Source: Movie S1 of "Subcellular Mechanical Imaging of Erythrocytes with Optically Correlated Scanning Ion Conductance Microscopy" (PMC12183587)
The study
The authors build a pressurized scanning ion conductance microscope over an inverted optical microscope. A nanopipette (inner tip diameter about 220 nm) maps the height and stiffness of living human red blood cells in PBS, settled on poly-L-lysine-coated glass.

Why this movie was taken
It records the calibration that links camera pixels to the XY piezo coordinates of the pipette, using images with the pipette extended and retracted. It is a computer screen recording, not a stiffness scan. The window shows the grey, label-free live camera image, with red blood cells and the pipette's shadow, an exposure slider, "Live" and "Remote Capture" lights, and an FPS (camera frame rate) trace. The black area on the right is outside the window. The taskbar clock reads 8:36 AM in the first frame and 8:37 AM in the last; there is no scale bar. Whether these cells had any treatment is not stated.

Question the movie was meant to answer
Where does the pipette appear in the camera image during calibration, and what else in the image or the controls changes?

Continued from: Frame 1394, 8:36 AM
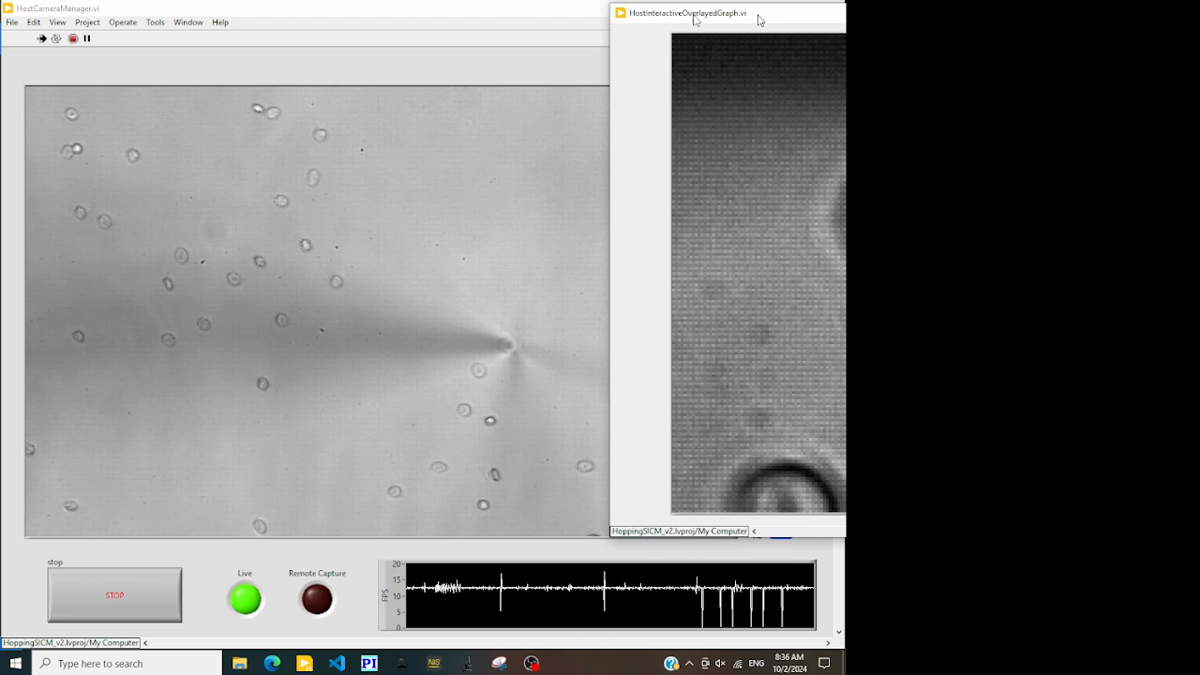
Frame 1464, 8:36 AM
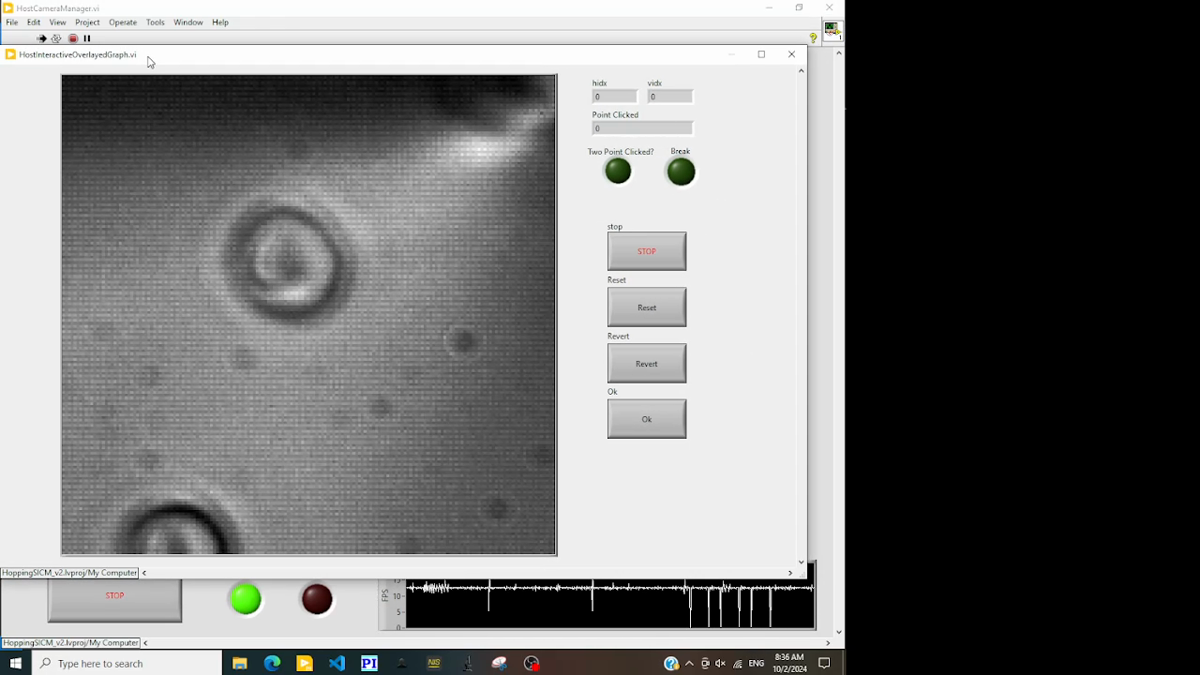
The software now presents one red cell as a reachable target: the fully revealed window almost certainly magnifies the pipette's original neighbour. The cell's place beside the tip's bright flare, with a second cell cut off at the lower edge, matches the live layout, so the two partial objects in my last note are these neighbouring red cells. The view spans about four cell widths, roughly 30 µm at a usual cell diameter, with the tip near one corner. It extends in the same two directions as the calibration moves and over a similar length, so it is probably the piezo's scan area.

The cell's concentric rim, pale ring and darker centre fit a biconcave disc, but refraction and focus could produce the same pattern. It does not change, though the image may be stored. The index and clicked-point fields read 0 and both indicators are unlit, so no scan region has been chosen. Live stays lit, and the FPS trace gains no new drop.

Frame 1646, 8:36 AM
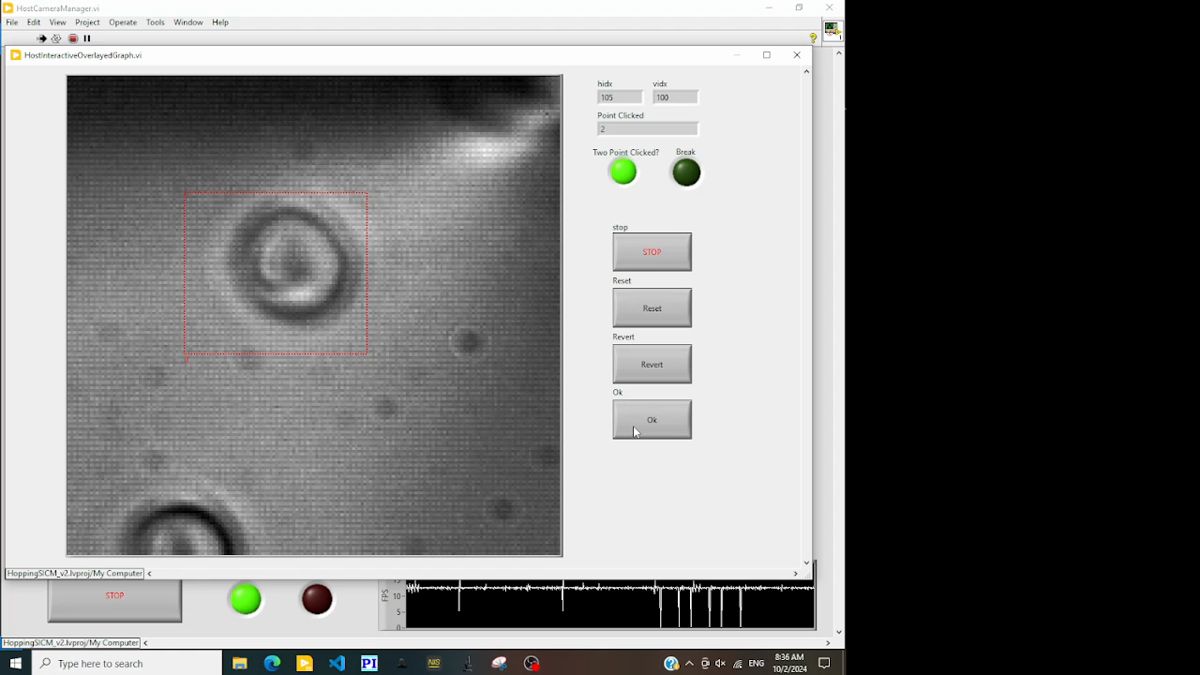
The red cell beside the pipette has now been chosen as the probable scan target, although nothing has yet been done to it. Two opposite corners are clicked in turn, the index readouts go from 0 to about 41/42 and then 105/100, Two Point Clicked? lights, and a dashed rectangle encloses the cell. The values match the two corners' positions, so they are probably image coordinates to be converted into piezo positions.

The region spans about one and a half by one and a third cell diameters, roughly 10–11 µm if the cell is of usual size. It includes the whole rim and centre with a margin of bare glass, which would give a height baseline and allow thickness and stiffness to be compared across the cell.

The cell and the tip's flare stay unchanged, but the image may be stored. The cursor rests on Ok without a visible press, Break stays dark, and the FPS trace gains no new drop, so neither a scan nor a further capture is evident.

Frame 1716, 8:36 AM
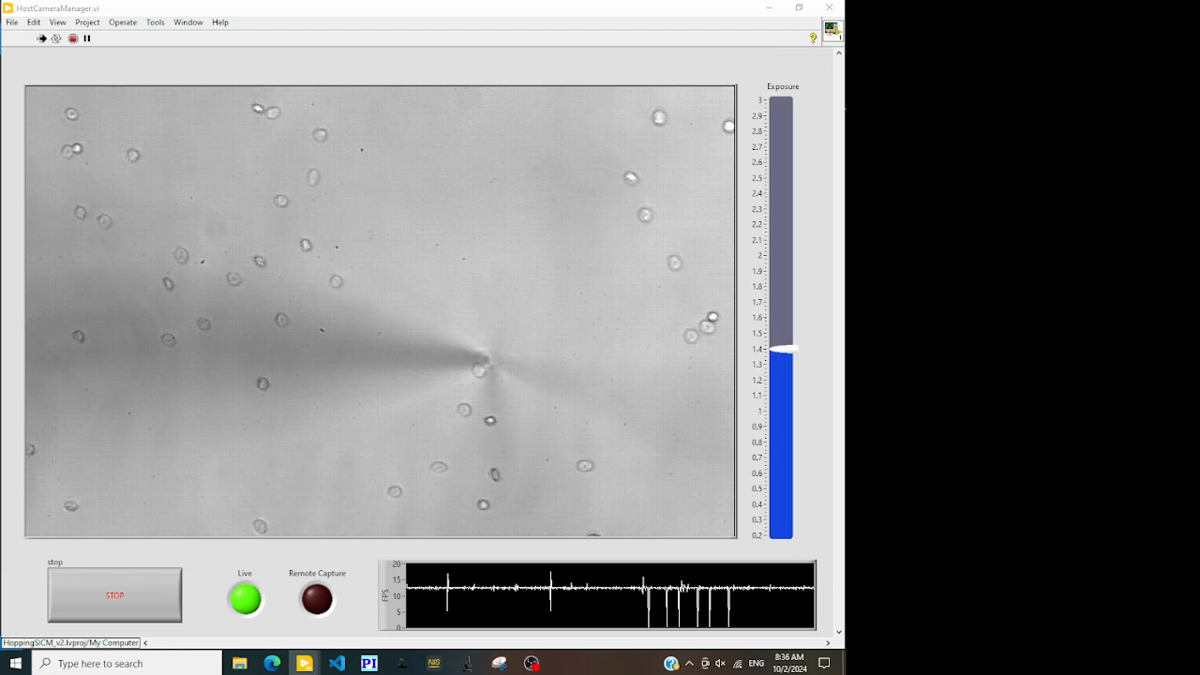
The chosen red cell reappears in live view still attached and with the same outline, and the pipette now moves to it. The Ok button darkens under the cursor and the overlay window closes, so the selection was accepted. The tip first rests, retracted, at its home site, then late in the interval shifts back toward its shank and across toward the cell by about two cell widths, roughly 13–15 µm at a usual cell diameter.

Its shadow now meets the cell's near edge, about where the corner of the selected rectangle lay. That agreement suggests the pixel-to-piezo conversion works, and this corner is probably the scan's starting point, although the tip could still be travelling.

The tip shows no resolved dark point, so it is probably still above the cell. The rim is partly masked by the tip's shadow and flare, and the cell is not visibly displaced or lysed, so neither contact nor stiffness probing is shown. Live stays lit, exposure remains near 1.4, and the FPS trace gains no new drop.

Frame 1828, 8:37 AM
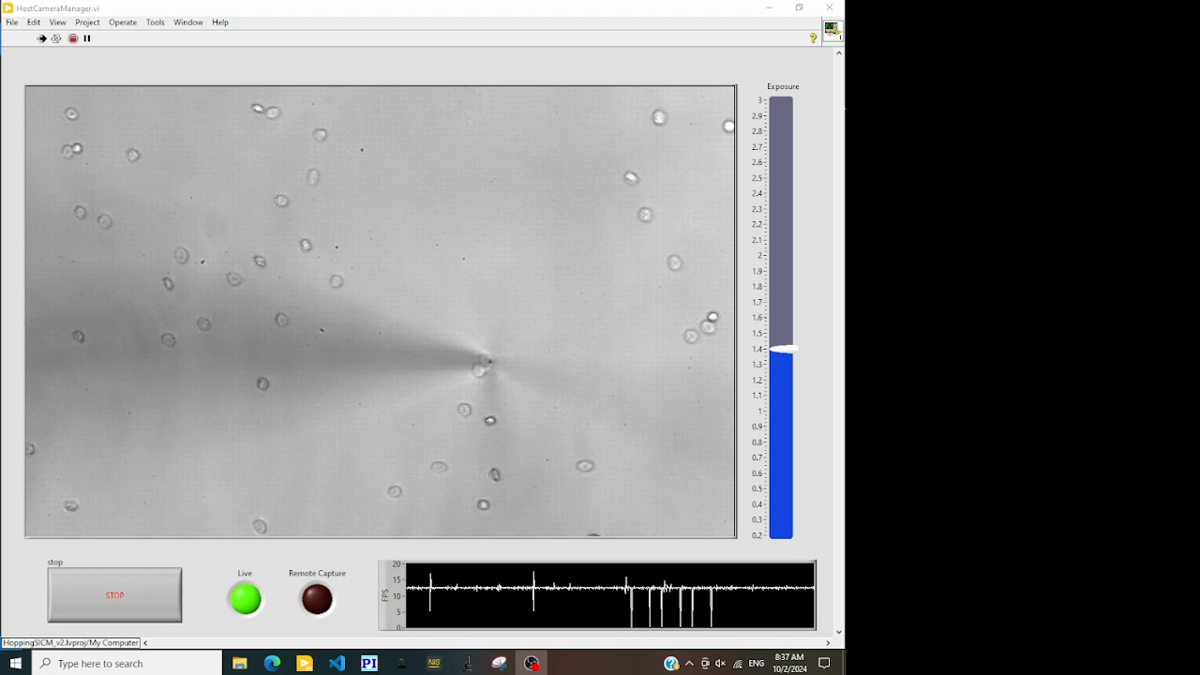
The chosen red cell stays attached and unchanged while the pipette is probably lowered beside it, making the first approach of its scan. The tip settles without further sideways travel, which resolves my doubt about whether it was still moving. It then regains its small dark point, the same sign seen in the probable extended captures, and keeps it for the rest of this interval.

The point lies about 3 µm outside the cell's outline at a usual cell diameter, within about 1.5 µm of where the selected rectangle's corner should fall, so the tip is probably over bare glass. An approach there would give a height baseline before the tip reaches the membrane. This supports the pixel-to-piezo conversion at this one location.

No stepping across the cell is visible yet, and its rim is neither dented nor displaced; nanometre indentation would be missed. In the distant cluster, the loose cell keeps slipping around its bright neighbour. Live stays lit, Remote Capture dark and exposure near 1.4, and the FPS trace gains no new drop, so this lowering is not another calibration capture.

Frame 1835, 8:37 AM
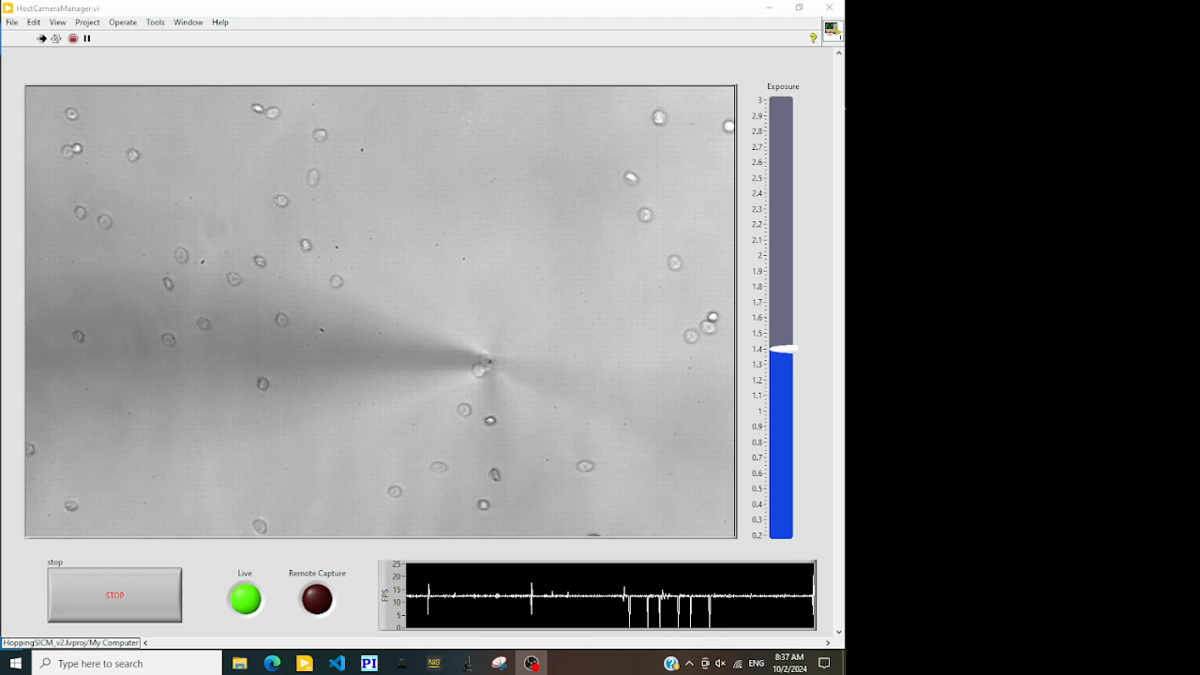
The chosen red cell and its neighbours do not visibly change: the cell stays attached with the same outline, and the pipette's small dark point remains just outside its rim. The tip is therefore probably still held low over bare glass, with no visible step onto the membrane. Over so short an interval, this stillness says nothing about the cell's stiffness, and nanometre-scale indentation or membrane flicker would be missed.

The only clear change is in the camera's timing. The newest FPS value jumps above 20, stretching the axis from 20 to 25, while Live stays lit, Remote Capture stays dark and exposure remains near 1.4. This upward spike differs from the six capture-related drops and resembles the evenly spaced spikes before calibration, so it is probably recurring camera or computer timing, not a seventh capture or a cellular response.

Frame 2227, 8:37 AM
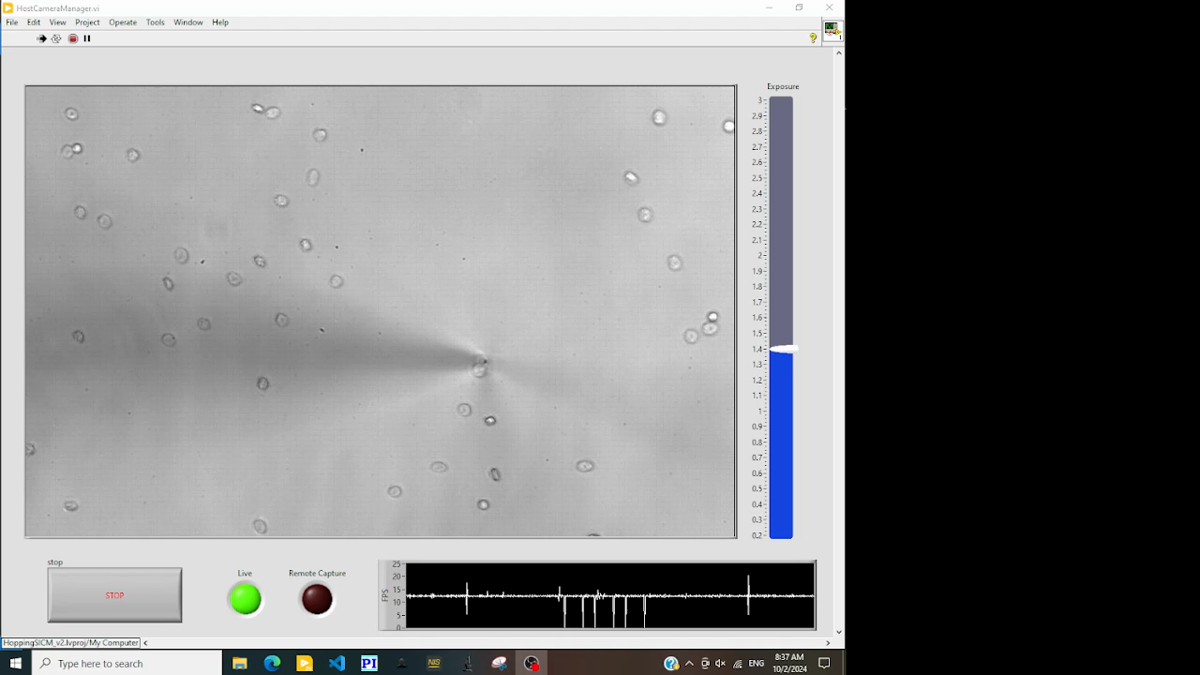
The chosen red cell stays attached while the pipette works along its selected region in separate hops. Three times the tip's dark point fades, the tip steps back toward its shank, and the point sharpens again. From other work, this is how hopping SICM maps a surface: the pipette approaches until ion current falls to a set point, retracts, then moves sideways to the next pixel (PMC13087940). Each step is about 0.8 µm at a usual cell diameter, and each cycle lasts no more than about four seconds by the on-screen clock. Within a landing the point sharpens quickly, eases slightly, then sharpens slowly again, probably a small back-off and a slower final approach.

The steps total about a third of a cell width, 2.4 µm, and run just beyond the upper edge of the cell, so these landings are probably still over glass. The cell's unshadowed rim does not move.

In the distant cluster, the loose cell slides a further micrometre or so around its bright neighbour, staying in contact, and its outline looks more oval. Weak attachment is likely; the pipette is far away. Live stays lit, exposure is unchanged and no capture-related drop is added.

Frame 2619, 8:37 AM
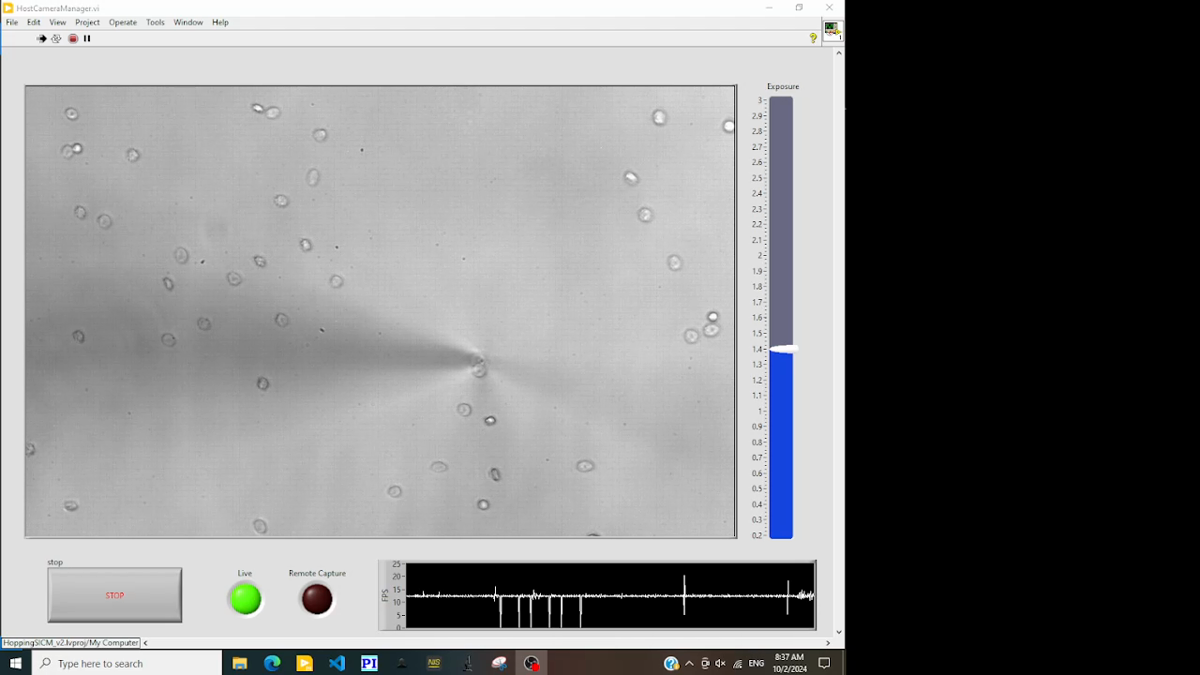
The chosen red cell stays attached as the pipette's hops bring it level with the cell's upper rim. Three more lift, step and landing cycles are completed at the same pace, and a fourth lift is under way at the end, which is why the dark point is faint there. The landings advance by about another third of a cell width, 2.5 µm at a usual cell diameter. The line runs almost straight, so it grazes the outer edge of the rim rather than crossing the cell; whether the opening is over membrane or glass cannot be settled at this resolution.

The rim away from the tip stays in place. Beside the tip the outline is hard to trace through the pipette's shadow and flare. Height, current and indentation are not shown, so stiffness is still unknown.

In the distant cluster, the loose cell slides on by nearly another micrometre and now lies almost directly across from its starting neighbour, still touching the bright one. A second brief FPS spike follows the first at about the spacing seen before calibration, so it is probably periodic timing rather than a product of the scan; slight jitter follows. Live stays lit, exposure is unchanged and no seventh capture-type drop appears.

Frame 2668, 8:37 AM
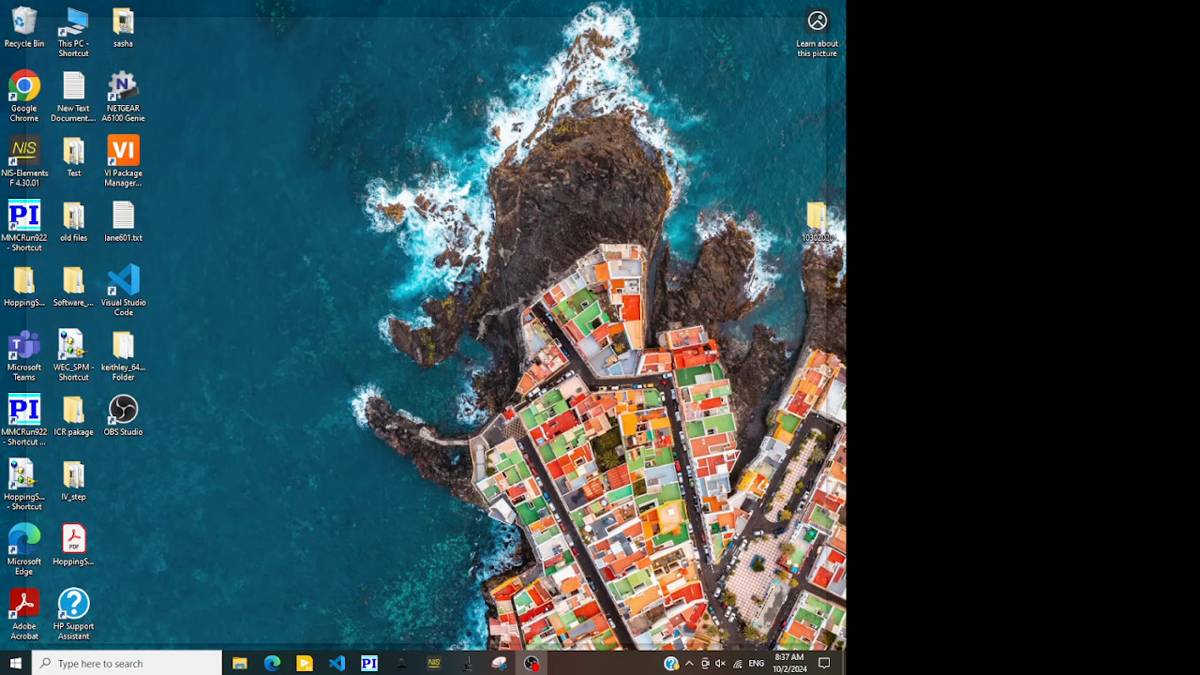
The chosen red cell is still attached when the pipette completes another hop beside its upper rim, just before the camera window fades out and the computer desktop replaces it. The tip comes down from its lift about 0.7 µm farther toward the shank, at a usual cell diameter, and its dark point becomes distinct again. It lands almost directly alongside the cell's centre line, at the outer edge of the rim. The cells leave view because the window was hidden, not because they detached or lysed.

Up to the fade, the cell and its neighbours keep their places, and the rim away from the tip does not move. Beside the tip the outline seems drawn toward a point, but the pipette's shadow and flare redirect the light there, so this is probably optical rather than membrane being pulled.

The scan may continue unseen, but no height or stiffness result is displayed. While visible, Live stays lit, Remote Capture dark and exposure near 1.4, and the FPS trace keeps its six capture-related drops and two brief spikes.

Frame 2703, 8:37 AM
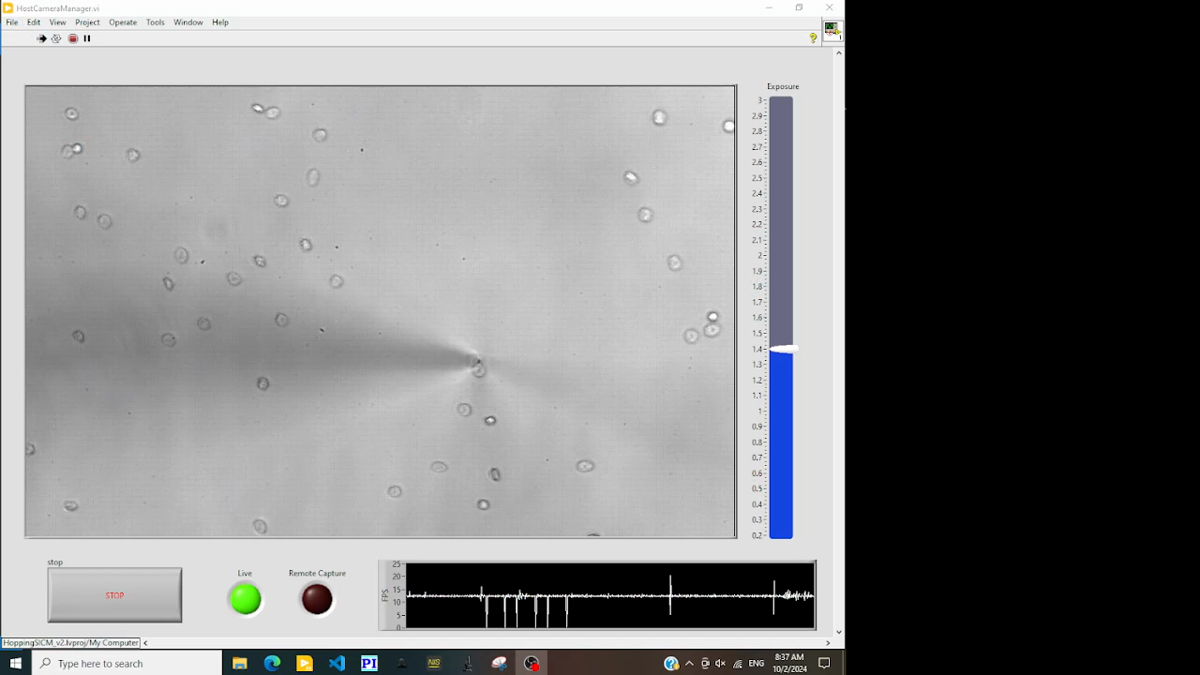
The chosen red cell and its neighbours are still attached, with the same outlines, when the camera window fades back in over the desktop. The cells were only hidden.

The pipette reappears at the same place as before the fade, with its dark point as distinct, level with the outer edge of the cell's rim. The tip is therefore probably still low, in the same landing. The gap is much shorter than one hop cycle, so no complete hop is likely to have gone unseen.

The rim away from the tip has not moved, although small indentations could have come and gone, so stiffness remains unmeasured here. Live is lit, Remote Capture is dark and exposure is near 1.4. The FPS trace keeps its six capture-related drops and two spikes. The slight jitter after the second spike had begun before the window was hidden, so switching windows did not start it.

